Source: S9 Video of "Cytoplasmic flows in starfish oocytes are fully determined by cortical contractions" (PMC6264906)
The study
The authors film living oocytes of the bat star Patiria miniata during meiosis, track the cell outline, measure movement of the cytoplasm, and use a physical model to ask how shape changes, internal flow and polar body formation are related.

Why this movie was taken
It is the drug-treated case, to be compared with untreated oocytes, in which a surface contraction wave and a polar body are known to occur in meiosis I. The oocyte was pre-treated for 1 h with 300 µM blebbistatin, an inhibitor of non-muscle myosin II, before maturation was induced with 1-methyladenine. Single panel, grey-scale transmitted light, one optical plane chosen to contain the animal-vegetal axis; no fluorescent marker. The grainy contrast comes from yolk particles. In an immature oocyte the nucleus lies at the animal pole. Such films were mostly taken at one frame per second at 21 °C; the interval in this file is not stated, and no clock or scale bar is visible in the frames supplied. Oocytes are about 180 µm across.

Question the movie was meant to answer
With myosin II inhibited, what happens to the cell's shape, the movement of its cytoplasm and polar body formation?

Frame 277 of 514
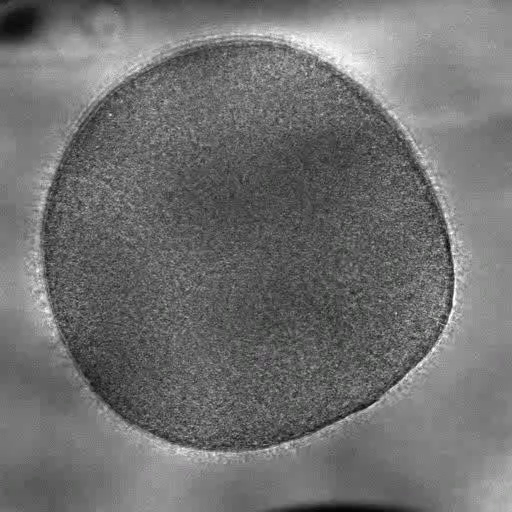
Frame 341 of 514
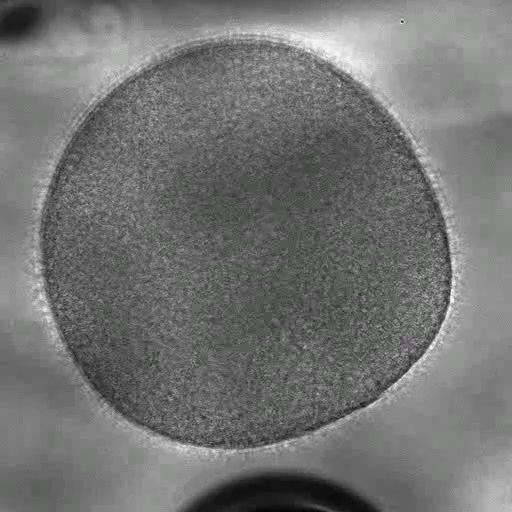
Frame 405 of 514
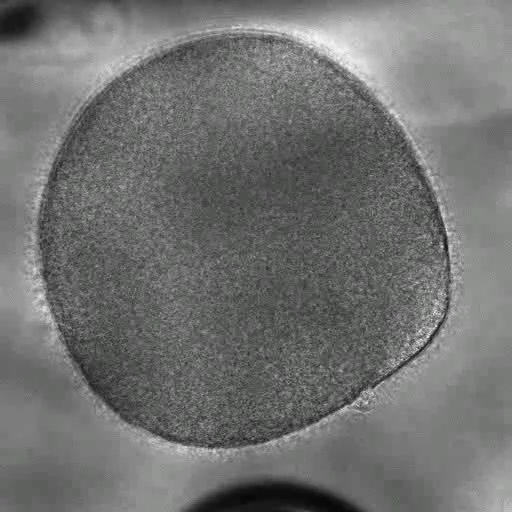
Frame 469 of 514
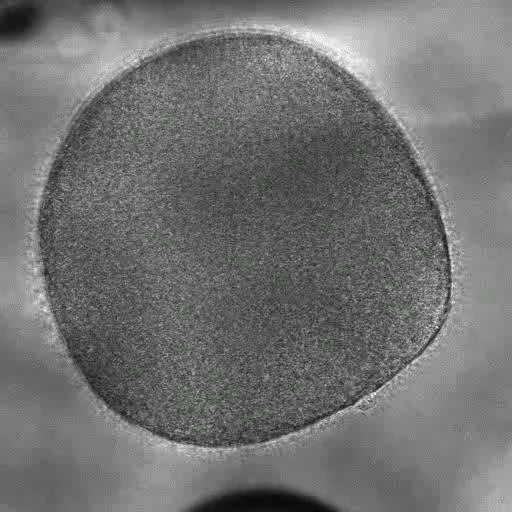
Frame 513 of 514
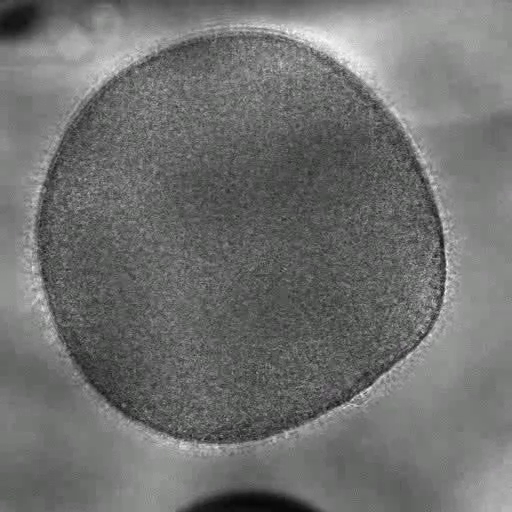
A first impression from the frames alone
The drug-treated wave is lopsided: the vegetalward stream outweighs the animalward stream in both rounds. Seen, from the notes' tracking: in round one the central yolk moves about 4 µm animalward, then about 9 µm vegetalward. In round two it moves only about half a micrometre animalward, then 4–5 µm vegetalward. The yolk does not visibly return between rounds, so displacement is net vegetalward, partly because the whole cell slides that way. Known: the wave starts vegetally and ends at the animal pole, so the two flow directions should reflect contraction at the two ends. Inference: blebbistatin may suppress the vegetal start more than the animal finish. The animal cortex might have stronger Rho input near the spindle or a contraction less dependent on myosin II. A uniformly scaled-down wave would keep the two phases in the same proportion as in untreated cells.

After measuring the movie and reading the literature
Lopsided yolk flow also occurs without drug
In a starfish egg cell treated with a myosin blocker the yolk moves about twice as far away from the polar-body end as it first moved toward it, but both untreated cells that I measured are lopsided in the same direction, so the lopsidedness alone does not show an effect of the drug.

What could not be tested comes first. There are only one or two cells per condition, one drug dose, no myosin or Rho signal, and no untreated second wave, so the proposed mechanism is untested.

The first reader saw that, in a blebbistatin-treated starfish oocyte, central yolk moves a little toward the animal pole and then much further away, and suggested that the drug weakens the vegetal start of the contraction wave more than its animal finish.

The movement is real. In the first wave I measure 4.3 µm animalward, then 9.05 µm vegetalward, as noted. The background is still, and a known movement added to quiet frames is recovered, with the upstroke about 10% low. The cell outline accounts for about 60% of the net shift, but relative to its centroid the strokes are still 2.7 and 4.6 µm (ratio 1.73). Two details are weaker. The second wave (0.8 then 4.8 µm) is cut off and its ratio is unstable. And yolk appears to creep back by about 2 µm between waves, part of which may be bias.

The lopsidedness is not specific to the drug. It is present in 2 of 2 untreated oocytes: S3, 22 µm up and 34 µm down in the lab, 1.45 relative to the centroid; and S6, at least 1.30 before its film ends. Against S3, the treated cell keeps 23% of the upstroke and 27% of the downstroke relative to the centroid, or 20% and 27% in the lab.

Some results go against a purely uniform reduction. The treated ratio is above S3 in every frame of reference, its patch bootstrap (1.57-1.93) does not overlap that of S3 (1.32-1.52) except in the matched off-axis region, and the S10 oocyte, labelled as treated, gives 1.8 in the lab against 1.53. The S10 value assumes its animal pole lies on the right, since I found no clear polar body there. A modest pole-specific effect therefore remains possible, at about 15%.

The paper plots the untreated imbalance in Fig 6E and says that upflow and downflow are not mirror images and that lasting displacement occurs near the still-deformed animal pole. For treated cells it compares only peak speeds (Fig 8D). Bischof and colleagues report that the same treatment almost abolishes contraction.

S10 is captioned as the S9 oocyte but looks different, so I counted it separately.

Conclusion: a sound measurement of what is mainly an ordinary feature; the pole-specific drug effect is not supported.

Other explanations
(1) Blebbistatin suppresses the vegetal start more than the animal finish. For: ratio above S3 in 2 of 2 treated cells (S9, S10), and a very weak upstroke in round two. Against: lopsidedness in 2 of 2 untreated cells; the excess is small; n is 1-2 per condition; S6 is only a lower bound and might reach the treated values; no molecular readout. About 15%. (2) Whole-cell sliding or contact with neighbours. For: centroid shift is about 60% of the net lab displacement, and a neighbouring body moves. Against: imbalance survives centroid and core-minus-flank subtraction, and the background is still. It explains part of the net shift, not the whole ratio. (3) PIV error or compression: injected motion recovered, upstroke 10% low; under 5% as the full cause. (4) Second wave intrinsically different: cannot be tested. (5) Out-of-plane rotation: cannot be excluded from one plane.

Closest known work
PMC6264906 (opened, the source): two-phase flow with unequal phases plotted for an untreated cell, weaker flow with blebbistatin. Left as new: only the numerical phase ratio in the treated cells, slightly above one complete control. PMC5636809 (Bischof 2017, opened by passages): wave is a myosin II-driven band running vegetal to animal; blebbistatin 300 µM for 1 h almost completely prevents contraction; polar body protrusion unaffected; waves recur in meiosis II. No pole-by-pole comparison in the passages read. PMC3832532 (not opened, abstract opening only): tension changes at the animal pole in meiotic division.

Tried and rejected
8-frame binned PIV with a misplaced cell centre underestimated the wave and was replaced. Single-pair PIV at fixed points was too noisy. Stage drift rejected. Axis turned 15 deg and different core regions: imbalance stays. S10 arrow extraction over-weights long arrows, so S10 numbers come from direct PIV with arrows masked, whose speeds are probably low and which has no centroid correction. Polar body in S10 not clearly found.

